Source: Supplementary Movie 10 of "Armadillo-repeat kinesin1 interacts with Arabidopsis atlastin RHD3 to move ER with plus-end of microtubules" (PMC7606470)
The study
The authors screen Arabidopsis for mutations that modify the root-hair defect of rhd3 mutants, and use live imaging to ask how the endoplasmic reticulum (ER) and microtubules relate during tip growth. RHD3 is an atlastin-related GTPase that fuses ER tubules. ren9-1 is a mutation in ARK1, a kinesin.

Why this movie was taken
It is the reference recording for a comparison with ren9-1 (Supplementary Movie 11). It shows one growing root hair of an rhd3-1 plant expressing YFP-RHD3; the paper's text treats this line as the wild-type condition. Single panel, greyscale; brighter means more YFP-RHD3, a protein of the ER membrane. No drug treatment is stated. The file has 100 frames. No clock or scale bar is printed; the methods give 100 ms between frames for short-period RHD3 imaging (written as RFP-RHD3) and 100-frame, 512 × 512 pixel sequences for streaming analysis, so this movie may last about 10 s, but that is not certain.

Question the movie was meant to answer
Where is YFP-RHD3 along a growing root hair, and how does its signal move over time?

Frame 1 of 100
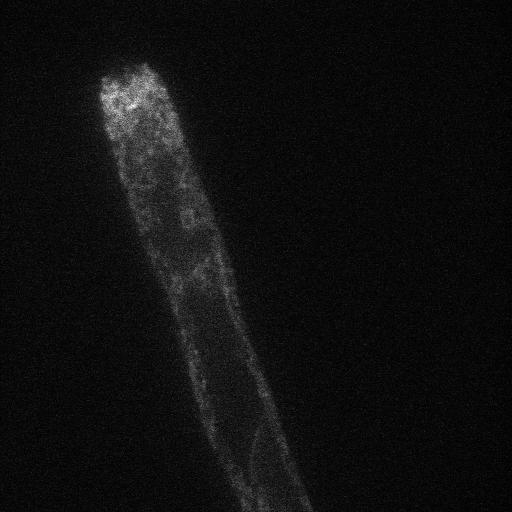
A root hair is one epidermal cell that grows only at its tip, where secretory vesicles deliver new wall and membrane. The ER supplies this secretion, and actomyosin streaming is known to carry ER and other organelles along the hair. RHD3 fuses ER tubules into a connected network; here YFP-RHD3 stands in for the protein missing in rhd3-1, so the hair serves as the wild-type condition. The movie asks where RHD3-bearing ER sits and how it moves, for comparison with hairs lacking normal ARK1, a kinesin that could link microtubule behaviour to ER organisation.

At this moment the hair is strongly polarised. YFP-RHD3 is most concentrated in the cytoplasm just behind the apex, as a dense, uneven mesh, and it fades toward the base. The middle of the extreme apex is dimmer, probably because packed vesicles exclude ER there, though the focal plane could contribute. Farther back, the ER is confined to thin cortical layers flanking a dark interior, most likely the vacuole, and a fine curved line near the base is probably a transvacuolar strand or a fold of cytoplasm. One frame cannot show streaming, and if the recording lasts only about 10 s, tip advance should be barely detectable.

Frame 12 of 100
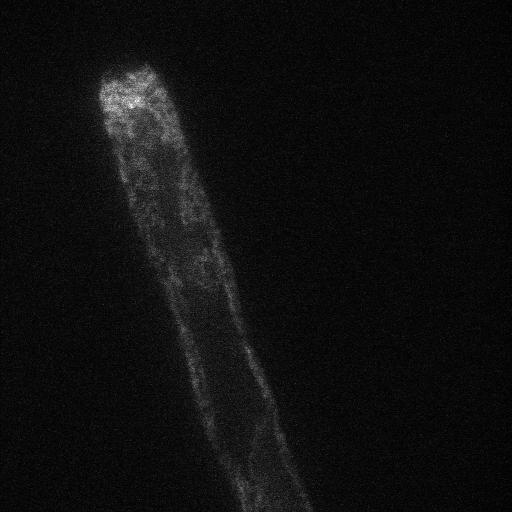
The ER is being remodelled quickly while the hair keeps its overall polarity, as expected if RHD3-bearing membrane is continually exchanged within a stable subapical zone. The mesh behind the apex changes its fine pattern over these 11 frames (about 1 s, if the interval is 100 ms), yet the YFP-RHD3-rich cap stays in place and the tip does not measurably advance. The dim notch at the extreme apex also persists, so it is not a momentary gap, though a focal-plane cause remains possible. Just behind the cap, a rounded YFP-RHD3-poor area becomes better defined, possibly a vacuole lobe or other large organelle excluding ER.

Farther back, the ER is already being carried toward the tip: along both flanks of the shank its fine texture shifts tipward by about a tenth of the hair's width, while the cap does not. This is probably actomyosin streaming in the thin cortical cytoplasm. Within this moving ER, an oblique strand across the hair closes into a rounded loop beside one flank, recognisable by about frame 10, and a small ring nearer the tip loses its outline. The curved strand near the base fades.

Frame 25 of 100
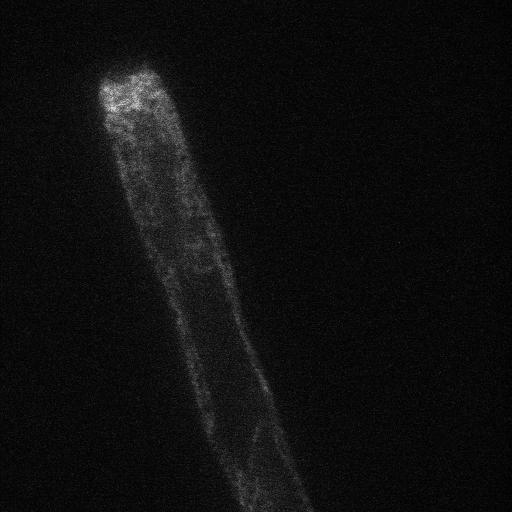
The ER keeps rearranging within a stable polarised layout, and the tipward transport in the shank quickens on one side. The rounded loop of YFP-RHD3-bearing ER travels toward the tip as a unit, its basal edge gaining about a fifth of the hair's width, and the cortical ER on the adjacent flank moves with it. The opposite flank also moves tipward but several times more slowly. Actomyosin streaming is the likely driver, although a vacuole surface advancing behind the loop could help push it; the shared motion of many small features makes a mere focus change less likely.

Just behind the apex, the rounded ER-poor area keeps its tipward edge but opens basally into the dim central channel. The dense ER stays in the cap, whose mesh keeps changing while the apical notch persists and the tip shows no clear advance.

The fine strand near the base is distinct again, so its earlier fading was probably a focus shift or slight movement rather than loss, and this strand outlasts the finer mesh.

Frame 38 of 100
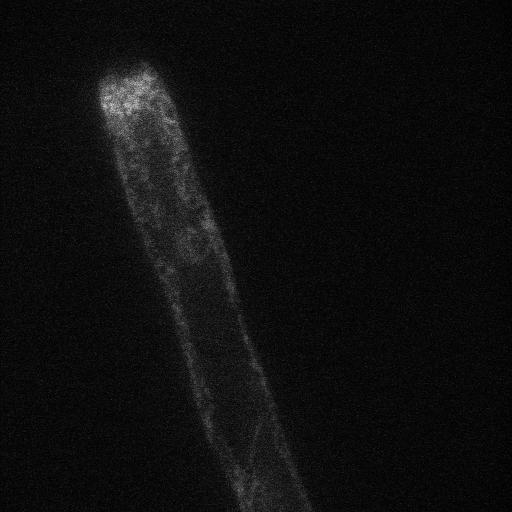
The ER loop in the shank holds together as it is carried toward the tip, and its outline sharpens. It is now a ring nearly half the hair's width across, with a dimmer centre clearest around frames 31 to 37 and partly filled by frame 38. Its basal edge has gained roughly another seventh of the hair's width. ER membrane probably wraps a rounded body, such as a small vacuole or large organelle, or forms a coherent loop of its own; YFP-RHD3 alone cannot identify it. The adjacent cortical ER gathers into a brighter spot that keeps pace with the ring, perhaps where cytoplasm is squeezed against the wall. On the opposite flank, cortical ER gathers into a smaller loop that shifts much less.

The ER-poor area behind the cap regains a more rounded outline. The cap's mesh keeps turning over, with the apical notch and tip position unchanged. The basal strand persists, supporting a more stable structure there than the rapidly remodelled subapical network.

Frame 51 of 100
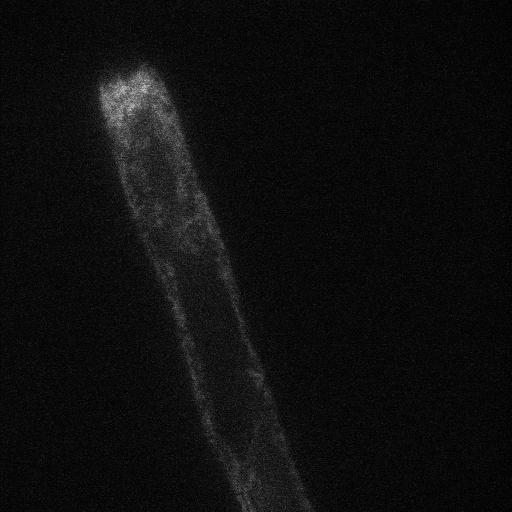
The ER ring in the shank loosens only late in this interval, while its drift toward the tip continues. It is still recognisable to about frame 49 and has become an irregular mesh by about frame 51, as the bright cortical spot beside it disperses. Since frame 10 it has kept its rounded form while moving about half a hair width, so it was carried as a unit. In growing hairs the nucleus keeps a near-constant mean distance from the tip (PMC11178823), so rapid approach to a still tip makes a nucleus less likely than a small vacuole, organelle cluster or ER loop, though short fluctuations are known.

Behind the apex, the ER-poor area becomes a longer, clearer channel, and dense ER arches around it from cap to flanks. On one flank that dense ER spreads a little way toward the base, opposite to the flow in the shank. This is probably the turnaround zone: organelles in these hairs are known to reverse in the subapical region (PMC3953408). The apical notch persists and the tip does not measurably advance.

The basal strand persists, fainter near frame 51. On the nearby flank, a cortical ER cluster brightens from about frame 46 and lasts through frame 51.

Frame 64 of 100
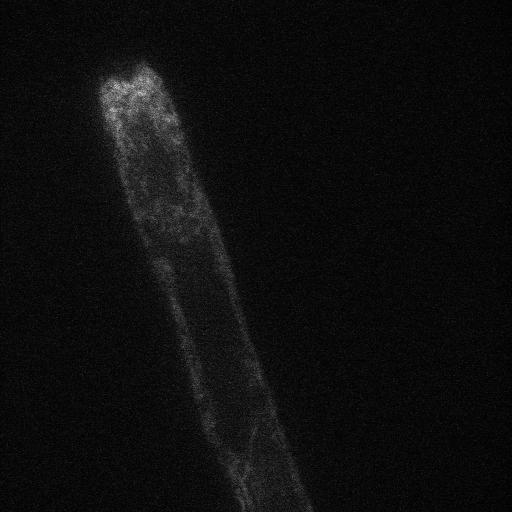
The ER in the shank spreads into a band across the hair while its drift toward the tip continues. At frame 51 this YFP-RHD3-bearing membrane lay mainly along one flank with scattered pieces opposite; from about frame 60 it forms a loose mesh joining both flanks, and its basal edge gains about a seventh of the hair's width. The ER-poor channel behind the cap is now closed on its basal side, so cytoplasm rich in ER probably bridges the hair between this area and the large, probably vacuolar, interior behind. Tipward-moving ER meeting ER that moves little near the cap could build such a bridge, as could ER entering the focal plane.

The cap's mesh looks coarser and continues to change, and its dense ER extends farther basally along one flank, again against the shank flow. The notch persists and the tip does not measurably advance. Nearer the base, the cortical cluster persists almost in place, while the ER ahead of it on the same flank streams tipward, so one cortical layer holds both slow and moving ER. The fine strand is distinct, supporting its longer-lived character.

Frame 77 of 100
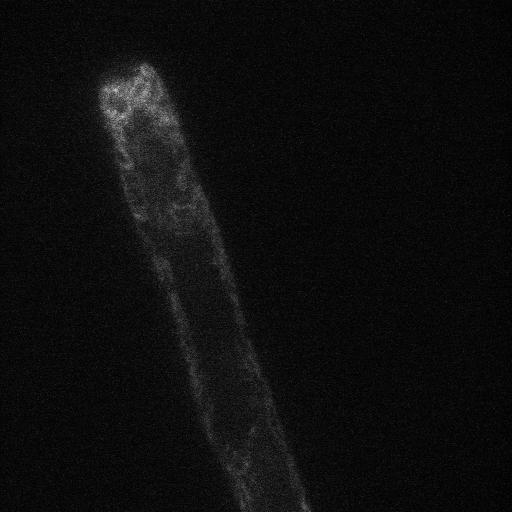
The dense ER behind the apex opens into a ring on one shoulder of the cap, the clearest single structure the cap has shown. Its mesh is still closed there at frame 68; by frame 71 YFP-RHD3-bearing membrane forms a ring about a third of the hair's width across, with a dimmer centre roughly half that size, and it stays nearly in place through frame 77. The ER probably wraps a small vacuole or another organelle carried into the cap, although a large mesh opening in the network could look the same. RHD3 fusion is known to close ER tubules into polygons, but no fusion event is resolved here.

The ER-poor channel becomes darker and more sharply bounded beneath the cap, with denser ER along its flanks. In the shank, the bridging band thins at its centre into looser loops, and its basal edge gains about a tenth of the hair's width, so the drift continues. Nearer the base, the persistent cortical cluster starts to shift tipward. The basal strand persists but becomes fainter beside a small loop. The apical notch persists, and the tip does not measurably advance.

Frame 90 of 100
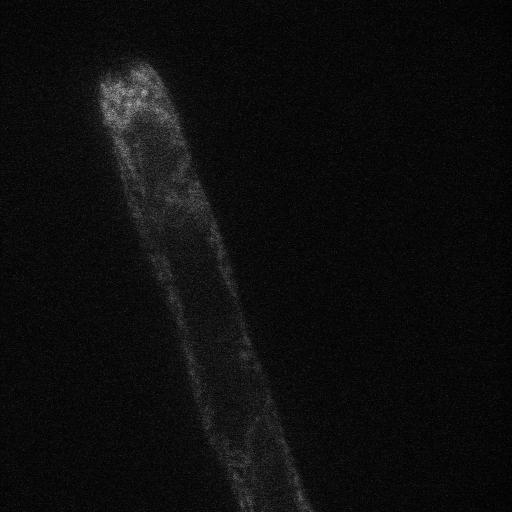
The ER fills in the opening it made in the cap, so that ring was a short-lived feature of a network in rapid turnover. The ring of YFP-RHD3-bearing membrane is still clear at frame 79, weakens by frame 81 and is replaced by finer mesh with a smaller gap from about frame 83. A small organelle leaving the focal plane, or tubules moving and fusing across a large mesh, could explain this; neither is resolved. By frame 90 the cap is a compact mesh with a smooth arched base over the ER-poor area, perhaps the rounded end of a vacuole lobe.

In the shank, the bridging band loses its loops after frame 79 and withdraws mainly to one flank, its basal edge closer to the tip. Behind it on that flank, the persistent cortical cluster also moves tipward, by about a fifth of the hair's width, while a cortical patch on the opposite flank hardly moves. ER transport is therefore tipward over a long stretch of the shank but uneven across the hair, as expected if streaming follows separate actin tracks. The basal strand remains visible as an arc. The apical notch looks shallower but persists, and the tip does not measurably advance.

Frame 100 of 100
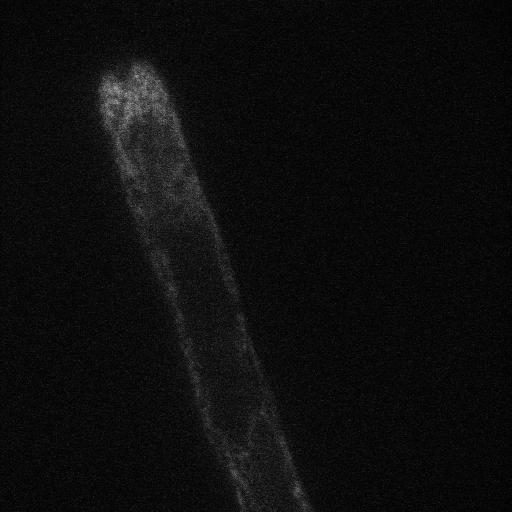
The ER keeps remodelling within the same polarised layout to the end of the recording. The apical notch deepens from about frame 95 and by frame 100 is a clear cleft between two shoulders of YFP-RHD3-rich membrane. The shoulders move forward by about a twentieth of the hair's width while the floor of the notch does not, so ER is probably reaching farther around vesicle-rich apical cytoplasm; this small shift cannot be told apart from a trace of growth, tilt or focus change. A small ER-poor gap is evident in one shoulder around frames 92 to 98, while the arched base of the cap over the channel persists.

In the shank, the ER that had withdrawn to one flank becomes more diffuse and extends partly across the hair again. Its blurred basal edge still moves tipward, by about a tenth of the hair's width, and the cortical cluster behind it follows, so the drift has not stopped. The opposite cortical patch stays nearly in place, and the basal strand sharpens into an arch, again outlasting finer mesh.

This reference hair therefore maintains a dense subapical ER cap over sparser cortical ER, with rapid local rearrangement, sustained but uneven tipward transport in the shank, and no clear tip advance.

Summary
A root hair grows by delivering secretory vesicles to its tip, and the ER supplies that secretion. RHD3 fuses ER tubules into a network, and actomyosin streaming is known to move it. Throughout this recording (about 10 s if frames are 100 ms apart), the hair keeps a dense YFP-RHD3-bearing cap behind the apex and thin cortical ER along a probably vacuolar interior. Within this stable layout, the fine mesh changes within about 1 s. In the shank, ER moves tipward from the start. A strand closes into a loop by about frame 10, travels as a ring nearly half the hair's width across to about frame 49, then loosens and bridges the hair from about frame 60. The basal edge of this ER shifts tipward by roughly nine tenths of a hair width overall and is still moving at the end. Near the cap, dense ER instead spreads baseward along one flank. A ring opens in the cap by frame 71 and is replaced by finer mesh from about frame 83. The apical notch deepens after frame 95. The tip does not clearly advance, as expected over so short a time. Overall signal falls smoothly by about 30%, probably bleaching, so general dimming is not ER loss.

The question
The movie answers the location clearly and the movement largely. YFP-RHD3 is most concentrated in the subapical cap, dimmer at the middle of the extreme apex, and sparse and cortical farther back (frames 1, 51 and 100). Its signal remodels in place in the cap (frames 1–12 and 71–83), while shank ER is carried tipward throughout, faster on one flank (about one hair width per 10 s or quicker, if the interval is 100 ms) than on the other, where a cortical patch hardly moves. Little return flow is seen in this plane beyond the spread near the cap, so it probably runs mostly at other depths. Growth itself, microtubules and ARK1's role cannot be judged from this recording alone.

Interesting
First, the large ER-poor interior extends tipward behind the moving shank ER, while the tip stays still. Because cortical ER on the flank, including a cluster near the base, also moves tipward, streaming is favoured, but an advancing vacuole could contribute. The motion is well supported, its cause is not. A tonoplast marker imaged with YFP-RHD3 would test this, preferably in a myosin XI-K mutant as well as with latrunculin B, since that drug itself brings large vacuoles toward the tip (PMC3792037).

Second, ER rings behave differently by place: one in the shank keeps its form for about 4 s while moving half a hair width, and one in the cap, about a third of the hair's width, lasts about 1 s (frames 71–79). ER may wrap passing organelles, or network meshes may open and close. The rings are clear, but their identity is uncertain. Vacuole, plastid or mitochondrial markers with fast z-stacks would distinguish these.

Third, the apical notch persists but changes depth, becoming a cleft by frame 100 as ER on its shoulders reaches slightly forward. Vesicle-rich cytoplasm may exclude ER and shift with secretion. Confidence is moderate for the exclusion and low for a link to secretion. A RabA4b vesicle marker imaged in three dimensions over minutes, alongside growth rate, would test both.

